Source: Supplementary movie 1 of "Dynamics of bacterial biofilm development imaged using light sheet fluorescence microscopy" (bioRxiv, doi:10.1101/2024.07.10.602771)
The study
The authors grow biofilms of Staphylococcus aureus and Pseudomonas aeruginosa, alone or together, inside a transparent FEP tube with slowly flowing medium at 37°C, and image them repeatedly by light sheet microscopy.

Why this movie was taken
It is the basic description of an untreated, single-species S. aureus biofilm. Planktonic cells were injected, left 4 h to adhere to the inner wall, and unattached cells were washed away with fresh medium. Cells express mCherry2-L from the capA promoter (orange in the legend, red on the title card; brightness is said to correlate with metabolic activity). POPO-1 (blue) labels extracellular DNA; WGA Alexa Fluor 488 (green) labels the matrix polysaccharide PIA. The movie opens with a title card. The last frame shows blue alone; whether channels are shown separately or merged elsewhere is unsure. Images every 30 min for 48 h, with elapsed hours printed. The tube's inner diameter is 300 µm; the imaged field is about 373 µm wide.

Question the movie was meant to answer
How do the cells, extracellular DNA and PIA change in amount and arrangement over time?

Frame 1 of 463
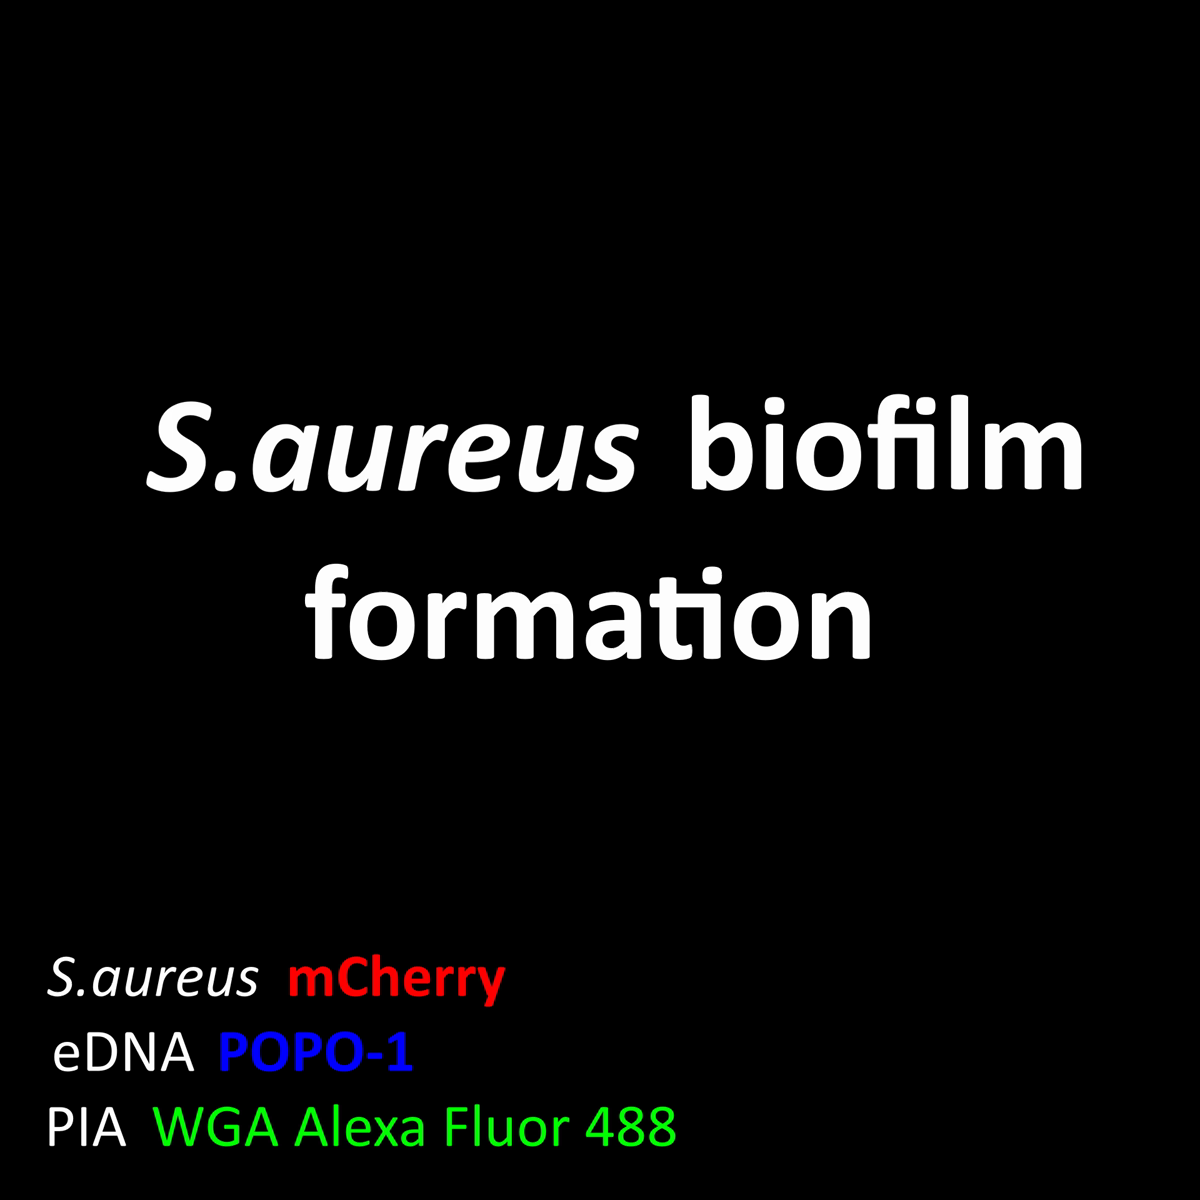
Staphylococcus aureus, a non-motile coccus, builds a biofilm by sticking to a surface, dividing in place and binding its daughters together with secreted and released polymers. In other work, two of these stand out. PIA, a positively charged N-acetylglucosamine polymer, is made at the cell surface and glues cells together. Extracellular DNA comes largely from cells that lyse, and its negative charge lets it bridge PIA, proteins and cell walls. Slow flow brings nutrients and carries off loose cells, so the biomass that stays reflects growth minus detachment.

The experiment follows all three parts for 48 h. mCherry2-L from the capA promoter reports cells and, roughly, their activity; a dim cell may be inactive rather than absent. POPO-1 does not cross intact membranes, so it should mark released DNA but also cells with broken membranes. WGA binds N-acetylglucosamine, so it can also stain the staphylococcal wall, and its signal need not be PIA alone.

This opening frame is a title card naming the three labels, so it shows nothing of the biofilm's state. From the protocol, the starting population should be wall-attached cells that survived the wash, probably sparse and with little matrix; the first images must test that.

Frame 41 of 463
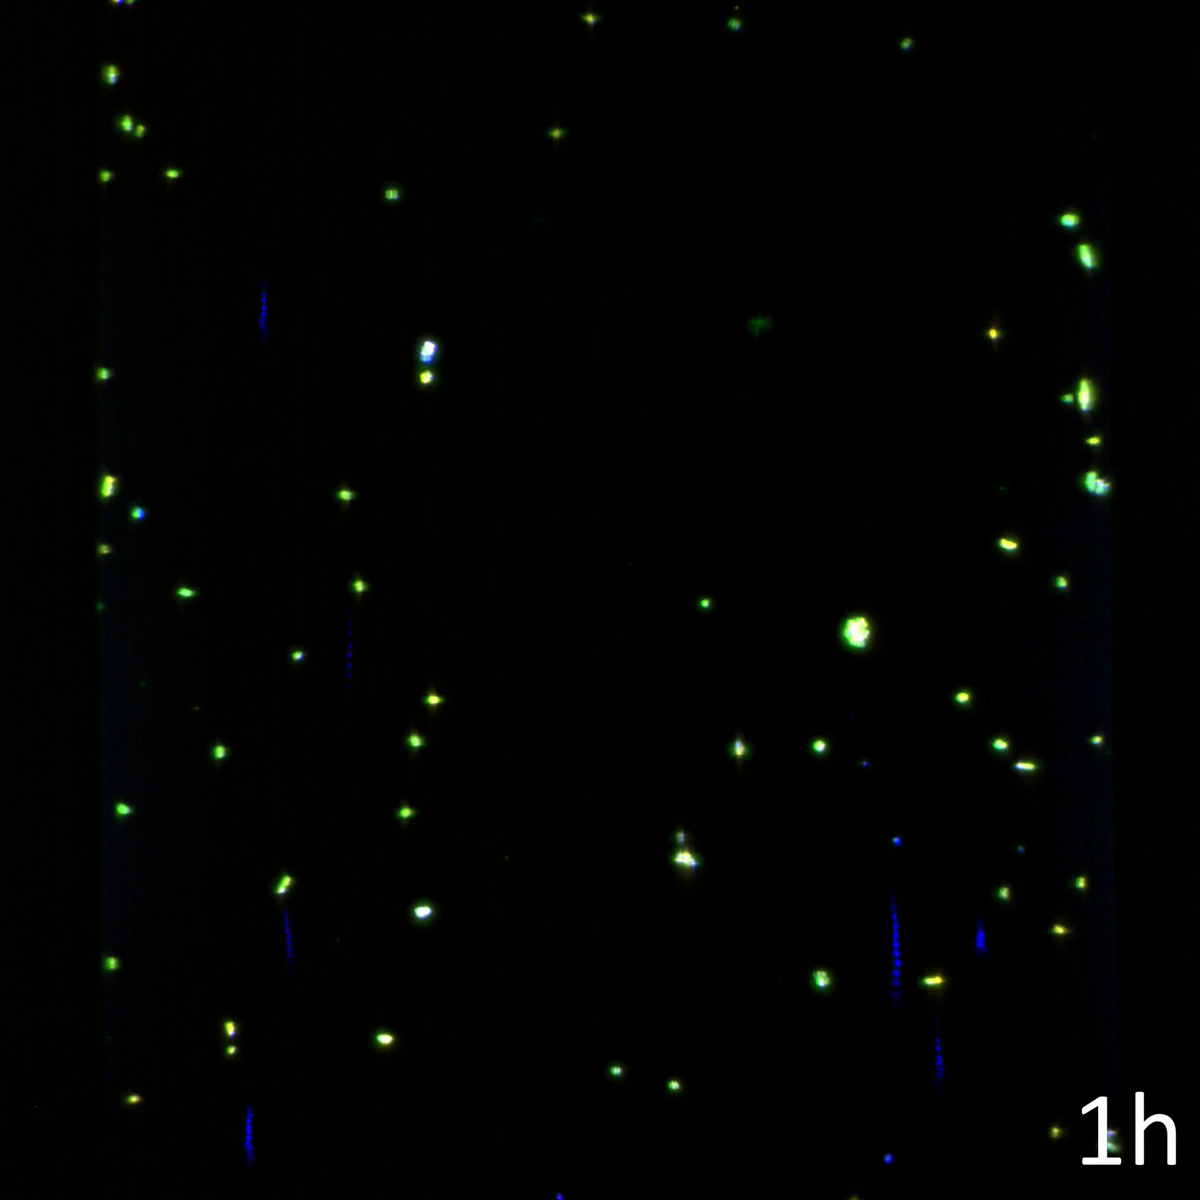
The biofilm is at its founding stage: the wash has left isolated *S. aureus* cells and a few small clumps on the tube wall, with most of the surface still bare. About 60 foci are scattered across the width of the tube and along both edges, as expected for a cylindrical wall seen in projection. Most are a few micrometres across, probably single cells, pairs or small groups. The largest clump, about 9-10 µm wide, may have settled as an aggregate or grown in place, since the cells had already sat on the wall for 4 h before the first image.

Nearly every focus carries both mCherry2-L and WGA, so the founders express the reporter and expose N-acetylglucosamine polymer. With WGA this tight to the cells, wall staining could explain much of it, and no PIA network is visible between foci. POPO-1 also accompanies nearly every focus, usually weakly and strongly only in a few clumps. The weak signal could be surface-bound DNA or bleed-through from WGA; the strong clumps suggest trapped DNA or damaged cells. The POPO-1-only streaks along the tube axis are probably DNA or dead cells drifting in the flow during the scan, not matrix fibres.

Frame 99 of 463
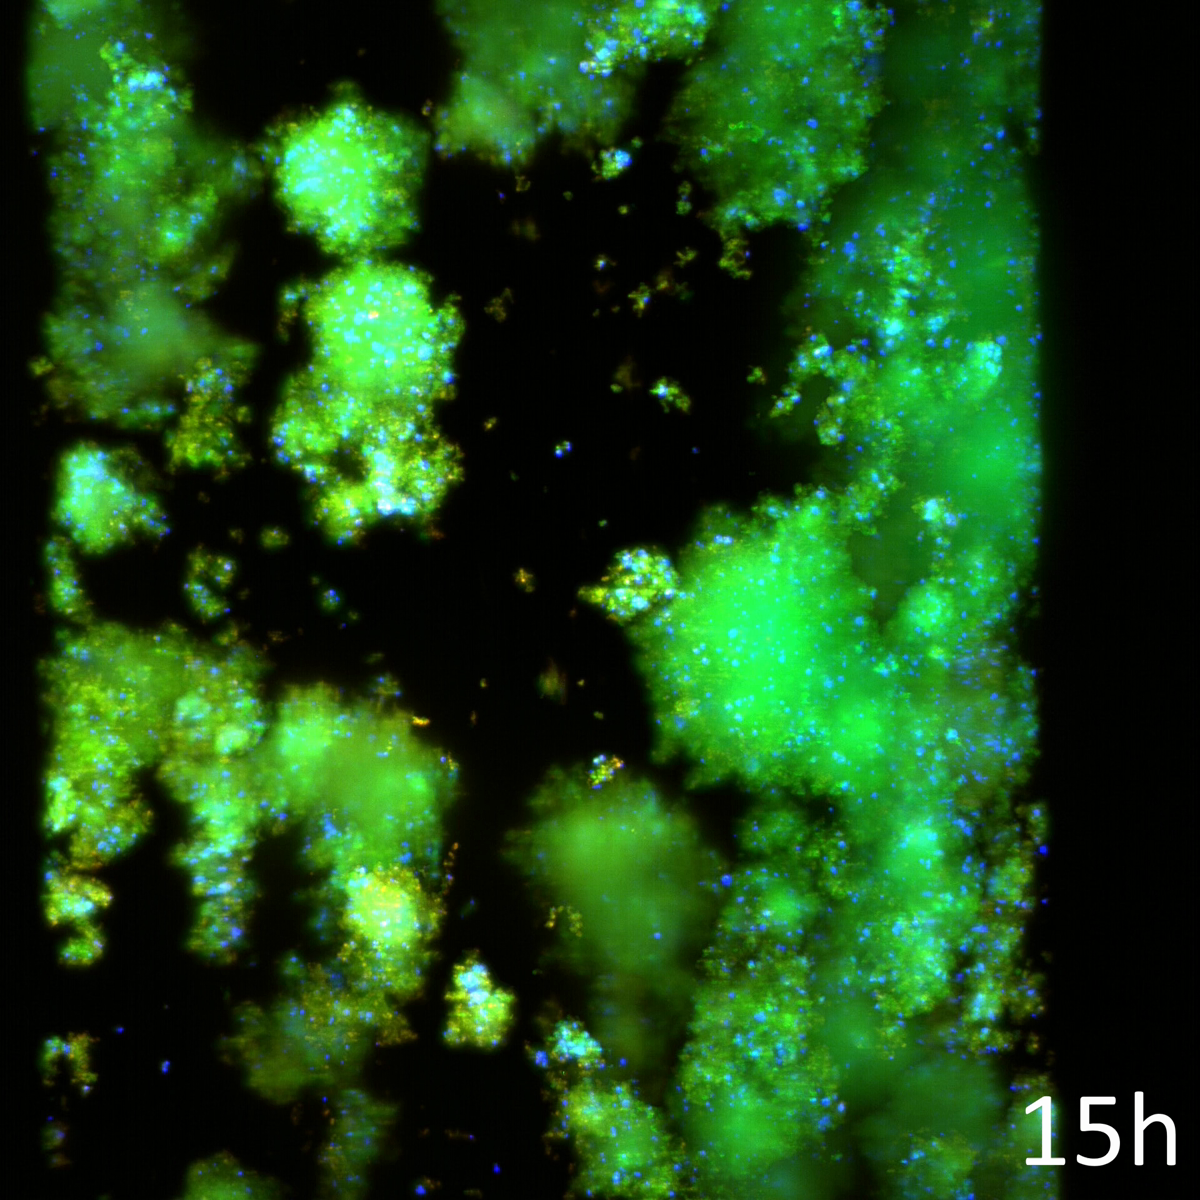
The founders first grow in place, and then abrupt losses and displacements reshape what they build. From 1 to 5 h each clump expands where it sits, fitting clonal division with daughters held together. In one half-hour step near 6 h, about a third of the larger clusters (16 of 45) vanish while neighbours stay. In other work nuclease drives an early "exodus" of cells (PMC6960292), but whole clusters leaving together also fits a pulse of flow. Near 11 h biomass streams along the tube during the scan; one step later several colonies are smeared or gone and much of one wall is continuous. Towers therefore fuse by displacement as well as growth, and by 15 h the largest clump, with merged neighbours, spans roughly 70-90 µm.

WGA brightens more than twofold on all colonies in the single step before that streaming, with little change in the other labels. Fresh lectin reaching the cells is at least as likely as sudden PIA synthesis. POPO-1 fills colony interiors by 11 h, consistent with lysis, then resolves into puncta and fades.

mCherry2-L falls several-fold in the cores of persisting colonies from 4 to 13 h, then begins to climb. Growth probably dilutes this stable reporter; poor oxygen or low promoter activity could contribute, although scattering may dim deep cells.

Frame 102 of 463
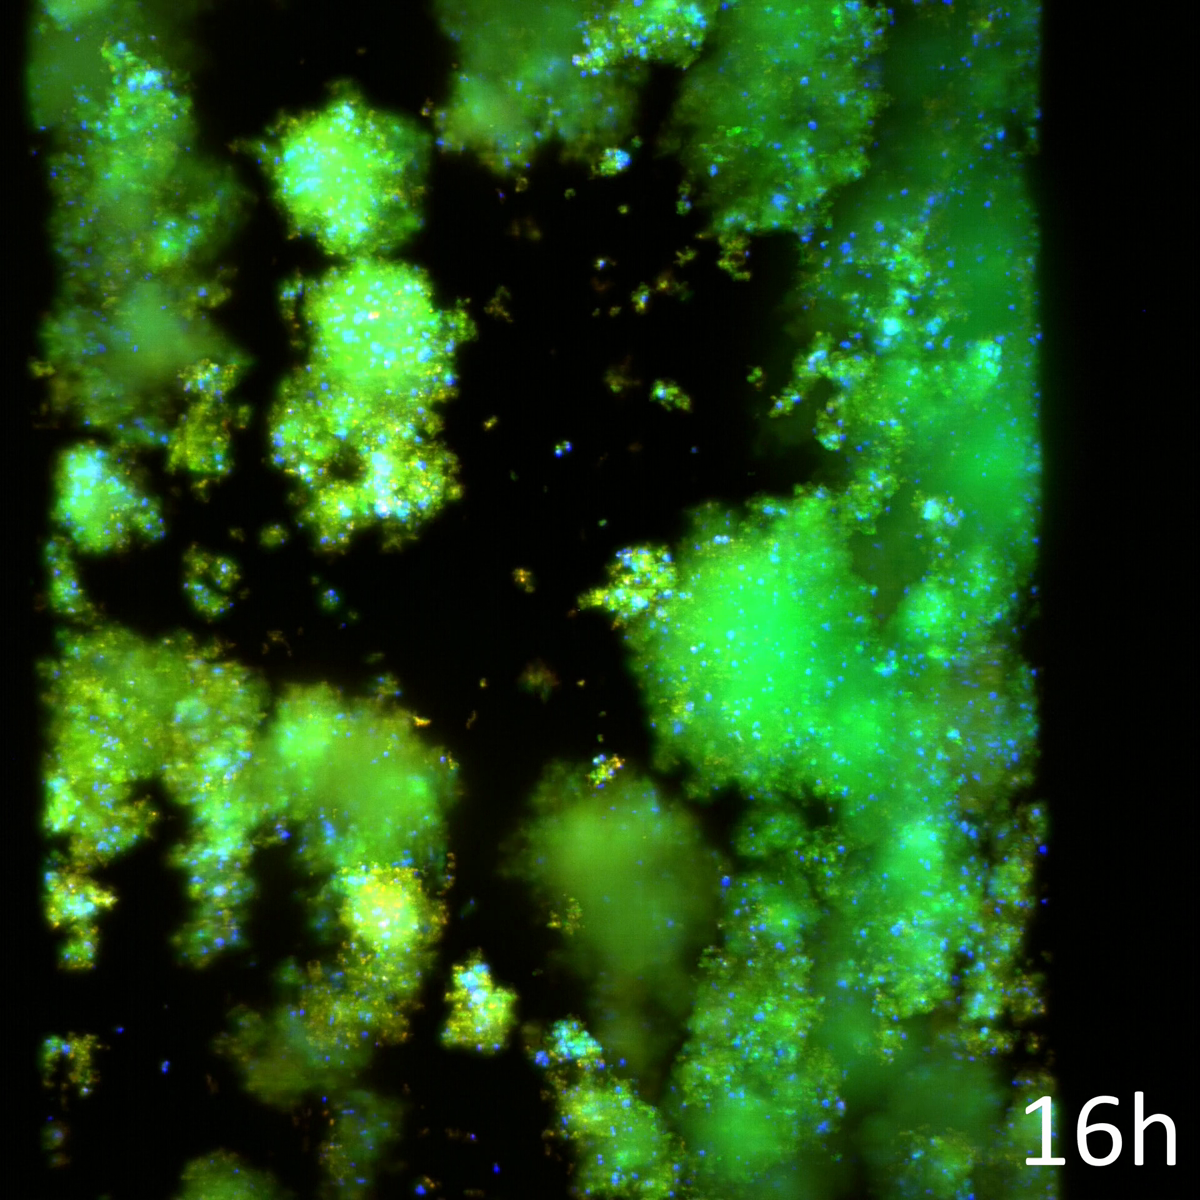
The biofilm is nearly holding steady in position over this step, which is a single 30-minute imaging interval. The towers keep their places and outlines, and even small clusters on the bare wall stay put, so adhesion is resisting the flow. Well-fed *S. aureus* can divide about every 30 minutes, yet no colony comes close to doubling its projected area. Average division has probably slowed, or shedding is offsetting it, although thickening along the line of sight would be hidden.

The signals are less still than the shapes. mCherry2-L rises by about 15% across most of the biomass, continuing the climb that began near 13 h, so cells are accumulating reporter before any visible disturbance. The paired towers have slightly rougher fringes of mCherry2-L-positive cells, and the void in the lower tower persists with a little more material around its rim; local division or recapture of drifting cells could produce either. WGA still fills the large masses. POPO-1 remains largely punctate and dims slightly in the towers, with no new diffuse release, so DNA loss appears to be slowing rather than finished.

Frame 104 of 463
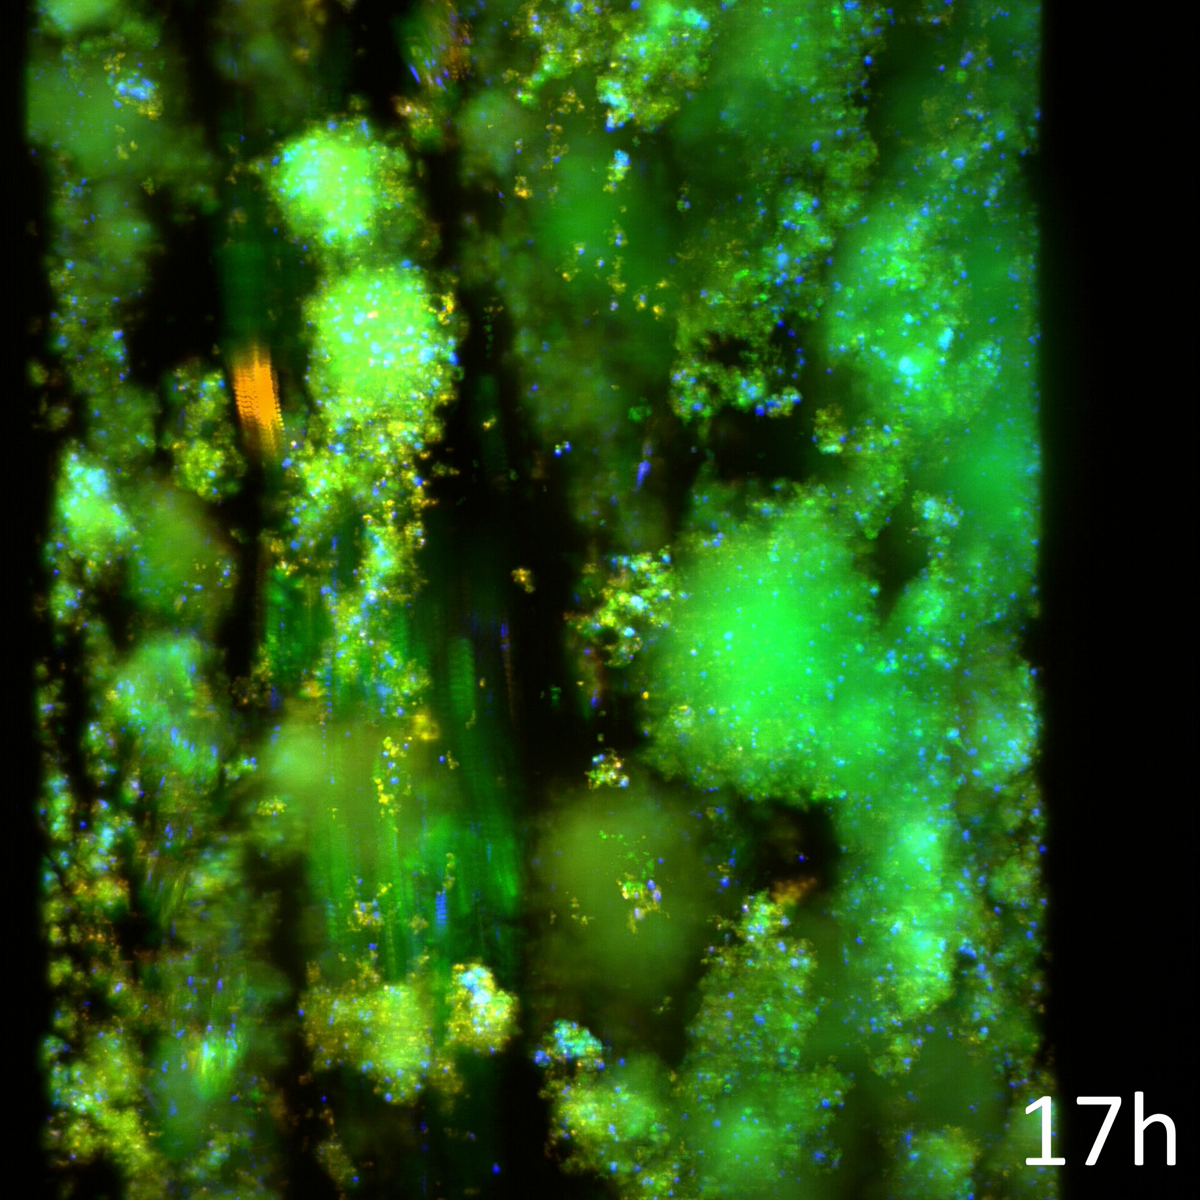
The biofilm has abruptly yielded to the flow: within one imaging step some masses break up or shift along the tube while others hold. The lower half of the paired towers, already weakened by its void, has lost its compact shape and trails along the tube axis, while the upper tower stays in place. Much of the biomass near the opposite edge has fragmented, though the large WGA-rich mass holds, and biomass now covers much of the formerly bare wall between towers. Division cannot do that so quickly, so it was probably displaced or carried in from upstream.

WGA-rich streaks suggest matrix-bound material moving during the scan. The lone mCherry2-L streak is probably a passing cell clump, since channels taken in sequence would miss each other's moving objects.

In other work, staphylococcal biofilms are viscoelastic and can roll or shed clumps under shear. This is the third abrupt event, after those near 6 and 11 h, and the spacing of about 5-5.5 h is strikingly even. That favours a recurring disturbance of the flow, such as a pump cycle, medium change or bubble, over a purely biological trigger; growth narrowing the lumen could have made the biofilm more vulnerable. The earlier steadiness therefore did not mean adhesion was secure everywhere.

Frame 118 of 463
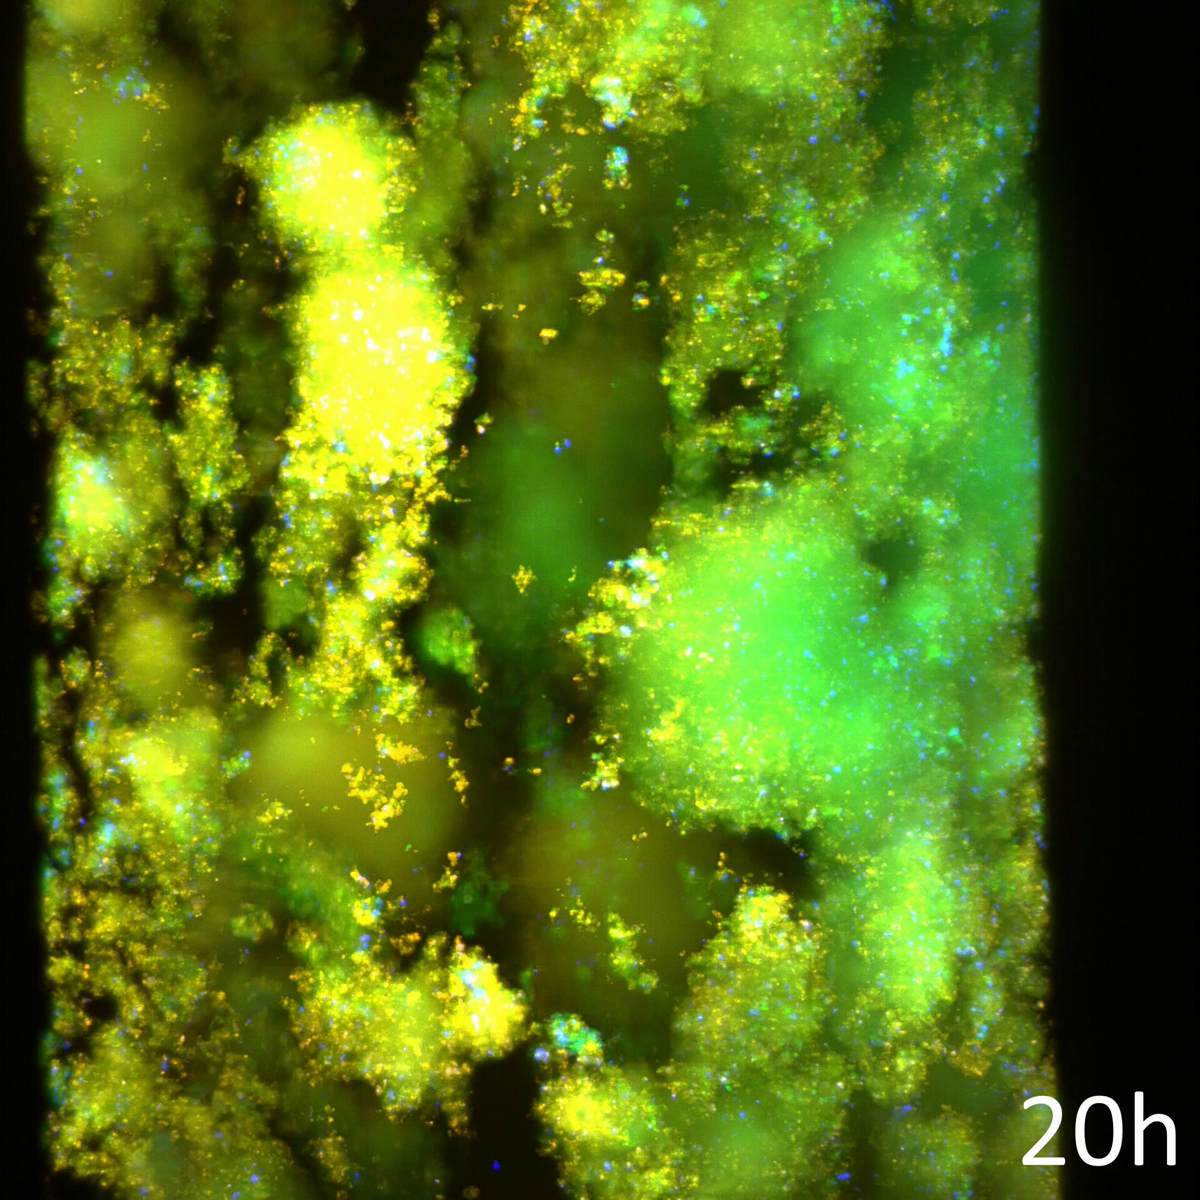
The biofilm is settling after the disruption: cells that stayed attached go on accumulating mCherry2-L, while matrix-rich material swaying or drifting in the flow comes to rest. Reporter signal climbs steadily, by about 11-14% every half hour from 17 to 20 h, with no sudden jump, and it rises in the paired towers' cores as well as at their surfaces. The earlier dimness of interior cells was therefore not a fixed inactive state. Because the climb began near 13 h, before the break-up, better nutrient or oxygen access afterwards cannot be its main cause, though it may have helped. Cells entering post-exponential physiology may have raised capA expression, and slower growth would dilute this stable protein less; improved mCherry maturation is another possibility.

Small wall clusters thicken in place, fitting division or capture of passing cells. WGA-rich streaks fade by 20 h, leaving stationary masses in the formerly open channel, so loose biomass probably re-anchored while some washed away. The large mass still looks WGA-rich, yet its core gains mCherry2-L more than twofold, in step with its margins; it started dimmer, perhaps because light is lost at depth. POPO-1 remains punctate, with no visible burst of diffuse DNA.

